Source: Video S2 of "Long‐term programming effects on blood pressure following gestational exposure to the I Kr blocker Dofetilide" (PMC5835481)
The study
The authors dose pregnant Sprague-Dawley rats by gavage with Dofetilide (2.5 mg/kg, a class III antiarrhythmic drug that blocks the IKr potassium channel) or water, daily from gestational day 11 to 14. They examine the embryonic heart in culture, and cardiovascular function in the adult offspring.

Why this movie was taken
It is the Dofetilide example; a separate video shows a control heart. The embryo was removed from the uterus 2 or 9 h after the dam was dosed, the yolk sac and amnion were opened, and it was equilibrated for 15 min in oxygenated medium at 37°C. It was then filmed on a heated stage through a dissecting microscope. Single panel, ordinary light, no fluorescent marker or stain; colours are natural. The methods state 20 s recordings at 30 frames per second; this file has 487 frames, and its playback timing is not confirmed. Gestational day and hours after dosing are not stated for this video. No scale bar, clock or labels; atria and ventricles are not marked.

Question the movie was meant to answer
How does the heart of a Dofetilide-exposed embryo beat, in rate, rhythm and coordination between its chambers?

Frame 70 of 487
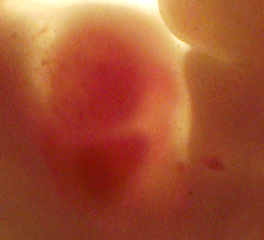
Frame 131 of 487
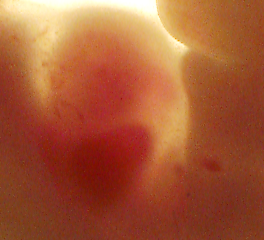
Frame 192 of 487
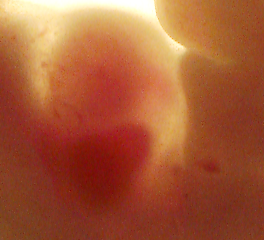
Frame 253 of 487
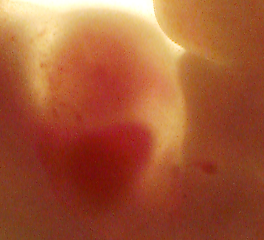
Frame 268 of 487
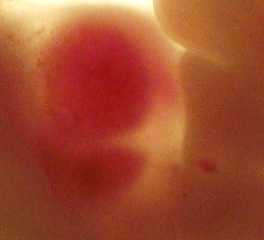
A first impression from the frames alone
The heart fires an early atrial beat after exactly two ordinary beats, thirteen times running, then after one. From the noted full states, the ordinary beats between early atrial contractions come in pairs: 56/68, 85/98, 115/127, 145/157, 177/188, 205/217, 237/249, 268/280, 303/316, 337/348, 371/382, 401/413 and 430/444. The count stays at two whether the early event is single and blocked or double with a conducted second beat. At least four ordinary beats precede the first early one at 45. After 444 the count falls to one (461, then 480, with an early contraction at 487). A random ectopic source would not keep a constant integer count. This suggests (inference) locked dynamics, such as calcium load or repolarisation delay building over two beats until an afterdepolarisation fires, or a driver locked to the sinus rhythm. The steps from at least four to two to one may show the heart moving between locked states within one short recording. The notes compare this with trigeminy and bigeminy, but they do not point out that the count is unaffected by the changing type of early event.

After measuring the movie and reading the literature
Drugged rat embryo heart: early beat every third
In a film of one dofetilide-exposed rat embryo heart, the atrium makes an extra early beat after exactly two ordinary beats thirteen times in a row and then after one ordinary beat twice, a rhythm doctors already know in human fetuses as blocked atrial trigeminy and bigeminy.

Three things cannot be tested here: the cellular cause, whether dofetilide is responsible, and whether the rhythm repeats. There is one drug film and one control.

The film shows one rat embryo heart. The dark lower chamber shrinks as the upper one fills, so I take the lower as atrium and the upper as ventricle.

The count holds. The atrial trace gives 53 beats, stable across thresholds. After ordinary beats at 1, 13, 26 and 38 a smaller early contraction appears at 45. From then on early contractions follow exactly two ordinary beats in 13 of 13 runs, then one ordinary beat in the last two. Labelling beats by size alone, or by interval alone, gives the same runs. The early contractions are visible by eye, present after 13/13 second beats and absent after 13/13 first beats. Random placement would do this about five times in a million. The count is still two after all five doublets. Two other readouts miss two or three of the beats, and an automatic border trace failed. The control beats regularly every 7.8 frames.

The early beat comes about 6 frames after the second ordinary one. The next ordinary beat follows in about 11 frames, slightly less than the usual 12, so the pacemaker appears reset. None of ten judgeable single early beats empties the ventricle; in five doublets it empties after the second. This is atrial trigeminy with blocked premature beats. Bigeminy rests on two cycles, so movement between locked states is only suggested.

A build-up over two beats has no clear mechanical sign. Atrial size and atrioventricular delay match between first and second beats (delay difference 0.02 frames, CI -0.29 to 0.31). A few small late differences exist, uncorrected for multiple testing, and voltage and calcium are invisible. Unchanged delay weakens AV re-entry without excluding it. A strict clock is disfavoured, because coupling does not compensate for sinus variation; a modulated clock remains possible.

The paper reports missed and uncoordinated beats, suggests AV block and says rhythm could not be analysed; Fig. 1A shows no such pattern. In this film the ordinary atrial rate is about a third below the control's, and the ventricle misses premature beats. Blocked atrial bigeminy and trigeminy, after one or two sinus beats, are established fetal diagnoses, and a constant count is what those names mean. This is a well-measured single example of a known rhythm, with an unproven mechanism.

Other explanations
1. Atrial echo (AV re-entry) after lengthened AV delay, about 12%. Test run: mechanical delay 2.76 vs 2.79 frames in beats 1 and 2, difference 0.02 (95% CI -0.29 to 0.31), p=0.54. For it: delay is nominally longer in beat 2 in 9/13, is lower at beat 13 (2.3, not followed by an early beat) and long at 480 (3.1), but beat 26, not followed by one, is also long (3.2) and 461, followed by one, is short (2.5). Echo without delay lengthening is not excluded.
2. Independent clock (parasystole), about 6%. Test run: coupling does not compensate for sinus variation, rho -0.10, n=13. In a simulation with assumed jitter a strict clock gave median rho -0.84 and a value this weak in 0.02%. Late cycles shorten to 18-20 frames, by about one sinus interval. A modulated clock reset by sinus beats is not excluded.
3. Mechanical recoil of the atrium, about 2%. Absent after 13/13 first beats despite similar ventricular emptying.
4. Random ectopy: p about 5e-6.
5. Artefact, under 1%: no repeated frames, slow corrected drift, clean control.
Doublets: in 5/5 the ventricle empties 2.2-3.0 frames after the second early beat, as in ordinary beats, but 6.9-8.3 frames after the first; slow conduction of the first is less likely but not excluded.

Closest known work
Nearest opened: PMC3403126, human fetus with blocked atrial trigeminy; defines blocked premature atrial contractions after one or two sinus beats as bigeminy or trigeminy, a cause of low fetal rate. Same: pattern, block, both counts. Differs: human third trimester, no IKr drug; doublets not described in the passages read.
PMC5815663 (opened): 15-year-old with non-conducted atrial premature beats in bigeminy, some conducting, possible sinus reset. Same: mixed block and conduction. Differs: postnatal, no drug.
PMC5835481 (source, opened): same embryo type and drug; rhythm not resolved.
Abstract only: PMC11968411, fixed-coupled supraventricular bigeminy/trigeminy from pacing at an integer ratio; PMC8201238, ectopy as commonest fetal arrhythmia.
Left as new: the same rhythm measured in one IKr-blocked rat embryo, with the count unchanged by doublets. Ritchie 2013 and 2015 (Dof embryo arrhythmia, cited by the source) were not found or read, so even this may be in print.

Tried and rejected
Phase-correlation drift correction jumped late in the film; replaced by spot tracking. Automatic atrial border position: too noisy. Progressive AV delay before the early beat: not found. Atrial level at +5 frames as build-up: set aside because early beats may already have begun. In the control, the ventricle-type ROI shows extra shoulders at low thresholds (74-79 peaks at 3-5, 66 at 10-15), which I take as plateau noise. Fig. 1A compared with the movie by eye only, inconclusive. Ten searches found no embryonic IKr trigeminy report; an eleventh, for the Ritchie papers, was refused.

